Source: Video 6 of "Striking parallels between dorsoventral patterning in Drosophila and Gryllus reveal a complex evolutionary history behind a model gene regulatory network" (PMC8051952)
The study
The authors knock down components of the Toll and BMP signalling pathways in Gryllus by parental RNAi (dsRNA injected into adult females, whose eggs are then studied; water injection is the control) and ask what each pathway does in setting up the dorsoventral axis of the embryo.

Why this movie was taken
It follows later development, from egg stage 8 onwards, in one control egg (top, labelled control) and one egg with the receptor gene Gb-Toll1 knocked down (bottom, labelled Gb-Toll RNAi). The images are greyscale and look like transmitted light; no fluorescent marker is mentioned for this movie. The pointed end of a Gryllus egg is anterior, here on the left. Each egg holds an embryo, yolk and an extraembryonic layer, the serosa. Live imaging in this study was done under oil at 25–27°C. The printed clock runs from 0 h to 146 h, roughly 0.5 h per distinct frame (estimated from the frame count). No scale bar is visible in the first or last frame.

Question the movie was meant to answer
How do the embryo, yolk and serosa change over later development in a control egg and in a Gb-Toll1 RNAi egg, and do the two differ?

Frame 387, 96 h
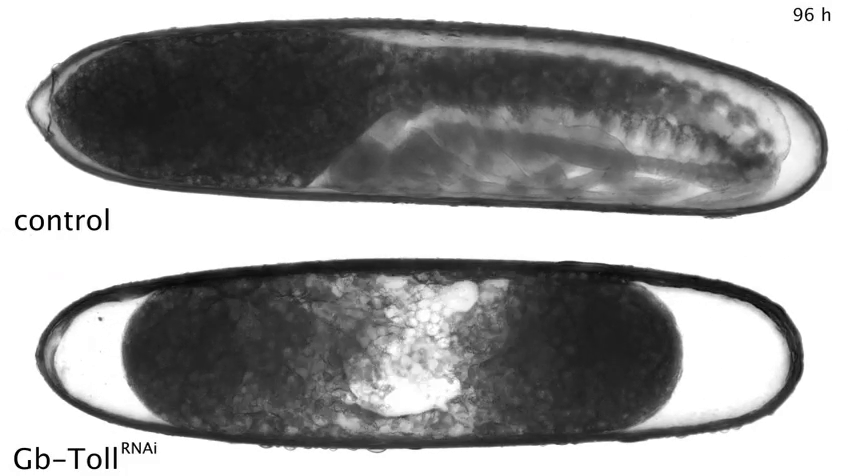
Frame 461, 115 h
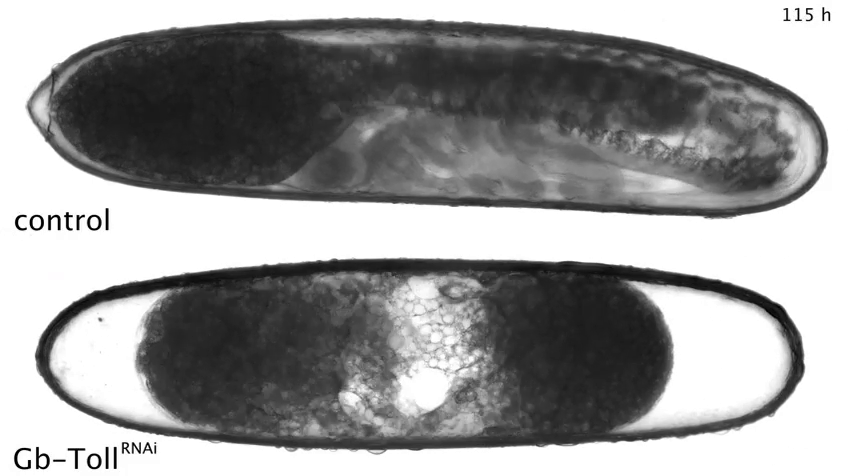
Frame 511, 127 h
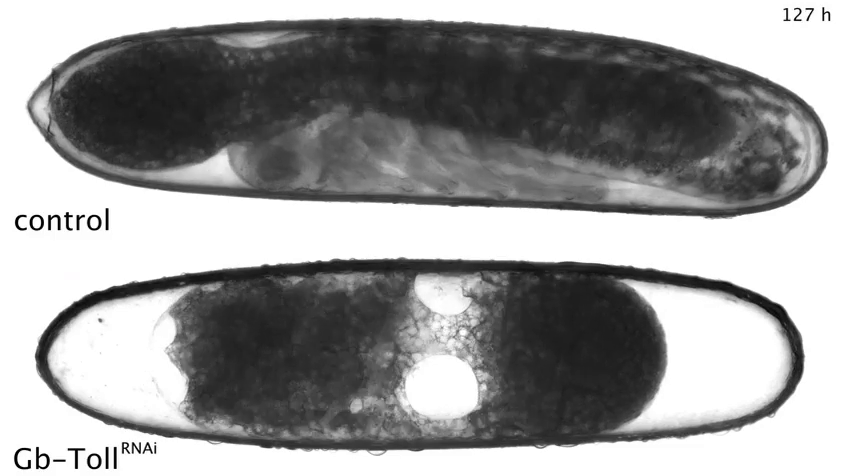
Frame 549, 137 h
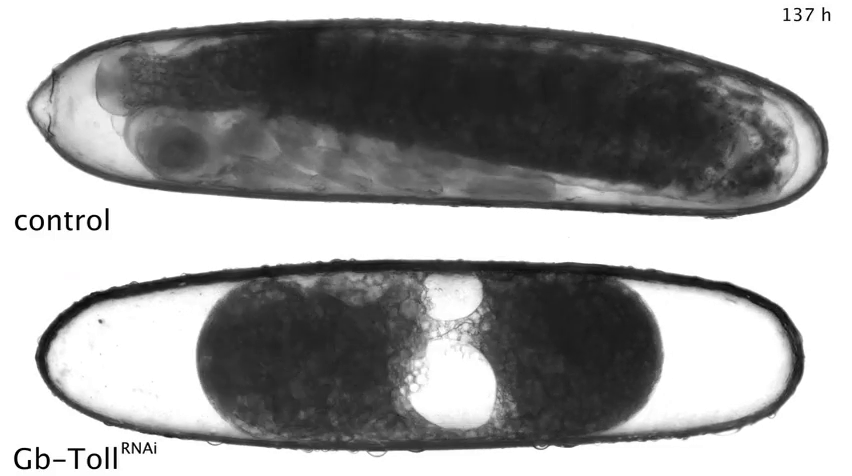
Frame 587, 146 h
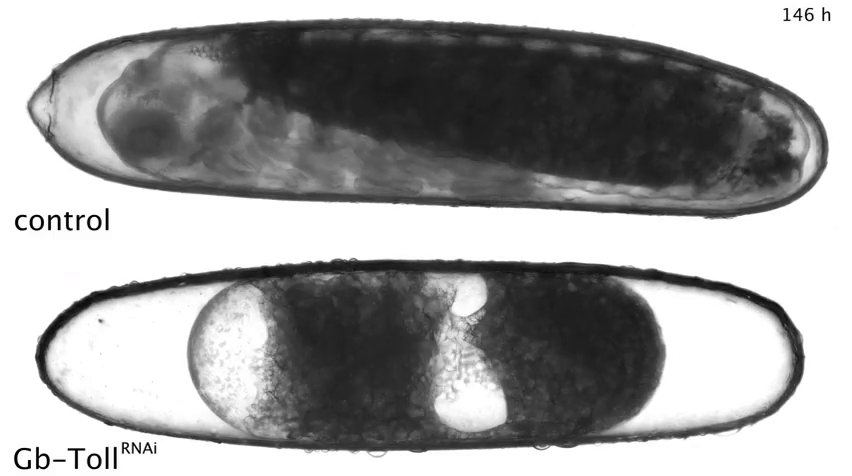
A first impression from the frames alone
Fluid bays merge into a lens, and the membrane over it thickens optically as it snaps back. Dents at 109-113 h deepen into scalloped bays at 121-127 h beneath a membrane so thin it is barely visible. At 130 h there is one clear lens, and its covering has moved back by about 4% of egg length and become a sharp dark line. Yolk then refills the lens by 137 h. A sheet that becomes more visible as it shortens fits an epithelium whose cells thicken on contraction or recoil, which would argue that the serosa is still coherent late in the movie. The cusps between bays look like points where yolk stays tethered to the membrane, so their loss could be the trigger for recoil.

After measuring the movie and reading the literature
Yolk membrane jerks back after fluid pockets merge
In one cricket egg lacking Toll signalling, fluid pockets under the front membrane merge and the membrane then jerks back within half an hour, but its outline keeps darkening after it stops, so shortening alone does not explain the darkening.

Two limits come first. The full sequence is seen in one egg, and whether the membrane is alive, contractile or tethered cannot be tested in these files.

When a cricket egg lacks Toll signalling no proper embryo forms, yet the serosa still shrinks from both poles, as the paper says. The question is how its anterior front moves between about 110 and 137 h.

The event is real. Dents deepen into two clear bays while the membrane stays put. The bays join by 128 h, the last cusp is gone at 128.5 h, and the biggest retreat, 3.1% of egg length, falls between 129 and 129.5 h. The posterior front shows no jump and the control egg's change stays within its usual range. From 128 h the front fits a circle within 0.4 px, as expected of a continuous sheet under tension.

The offered explanation is partly right. The line darkens during the step (optical density 0.060 to 0.139), but rises further to 0.306 over 4 h while the apex moves one pixel. Estimated area falls only about 7%. Shortening alone is therefore insufficient; yolk lining the cap as the lens refills is the better inference. It is not secure: a nearby speck also darkened and the shell edge softened between 130 and 132.5 h, so an imaging change overlaps the rise, and saturated white hides part of the early line.

Cusps as tethers are plausible: they reach the membrane at 124 h, and a still of another Toll1 RNAi egg shows a yolk bridge between clear bays. As a trigger they fare poorly. Only 1 of 3 anterior steps in this egg followed bays and cusps, and the central cusp already looks separate at 126-127 h.

Video 3 supports the coherent sheet. In one tkv RNAi egg a nuclei-covered serosa jumps back about 11% of egg length about 12 h before the embryo emerges. Bays are not identifiable there and nuclei near the rim did not clearly crowd. Video 5 stops too early. The control egg, too, shows thin membrane over clear fluid before katatrepsis.

The nearest paper opened shows beetle serosa contracting without prior rupture, and pseudocolumnar cells in normal contraction; fly work shows serosa-yolk coupling that is released. What remains new is the order of bays, lens and step in one egg. Membrane and myosin labels with a vital dye in many late Toll1 RNAi eggs would test the tether idea; rim sections at 128 and 134 h would show what darkens.

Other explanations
Not mutually exclusive; each percentage stands alone.

1. Serosal cells thicken as they contract (the reader's reading), about 25% as main cause of darkening. For: darkening during the step (0.060 to 0.139) precedes the speck change; Tribolium serosal cells become pseudocolumnar. Against: more OD is gained after motion stops, and area loss is small.

2. Focus, exposure, projection, clipping or refraction, about 30% as a major contributor. For: speck and shell edge change between 130 and 132.5 h, the background is clipped, and the Methods mention stack projection (use in this movie not stated). Against: OD also rises before and after the speck change; a lens-refraction line would be expected to weaken, not strengthen, as the lens shrinks.

3. Passive recoil or collapse in a dying egg, about 25%. For: no viability marker, no recognisable embryo. Against: the membrane still separates compartments and steps again at 137 h; neither proves life.

4. Cusp detachment as the trigger, about 15%. For: cusp loss precedes the largest step by 0.5-1 h; a still of another egg shows a yolk bridge. Against: 1 of 3 steps; the central cusp already looks separate at 126-127 h. Tethers outside the projection cannot be excluded.

5. Fluid passing from lens to mid-egg cavity drives retreat, about 15%. Lower mid-egg clear area: 3073 px at 127 h, 4173 at 128, 4070 at 129, 3383 at 130, 4612 at 137. The early rise fits; the fall at 130 h does not.

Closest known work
Nearest: PMC4786423 (Tribolium; passages opened). The serosa contracts without prior rupture in Tc-zen2 RNAi; wild-type serosal cells become pseudocolumnar with apical F-actin. Same: unruptured serosa contracting, thickening on contraction. Differs: beetle, amnion-serosa bilayer, no fluid bays against yolk. Left as new: the bays-lens-step order, in one cricket egg.

PMC8051952 (source; opened): serosal contraction from both poles and a still with bays and a yolk bridge; no dynamics found in the passages read.

PMC6231767 (Megaselia; passages opened): serosa-yolk sac coupling is released before free spreading. Same: attachment to yolk restrains serosa. Differs: early spreading, not late retreat.

PMC4407881 (Rhodnius dorsal RNAi; passages opened): displaced embryos, few amniotic cells; no late serosal retreat in the passages read.

PMC4423117, PMC11274815 and PMC3828757: search openings only, not opened. Searches 24-27 and 33-35 returned no report of this sequence in a cricket; openly licensed papers only.

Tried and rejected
First trackers failed: a 0.02 OD threshold skipped the faint line and reported yolk; the first circle fit locked on debris, which also contaminates the step list and the areas near x 135 in a check. I use ray tracking and bounded fits from 128 h; earlier fits are poor (residuals up to 8 px) and frame 511 is a tracking failure.

Drift and a missing interval were checked and not supported as the cause of the step. Focus or exposure change was NOT excluded for the later darkening; my first version understated this. Fluid transfer was inconsistent. The Video 3 nuclear count was inconclusive.

The control egg also shows thin membrane over clear fluid with a ragged yolk edge at 42-52 h, before katatrepsis, so this appearance is not unique to the knockdown; an embryo is present there.

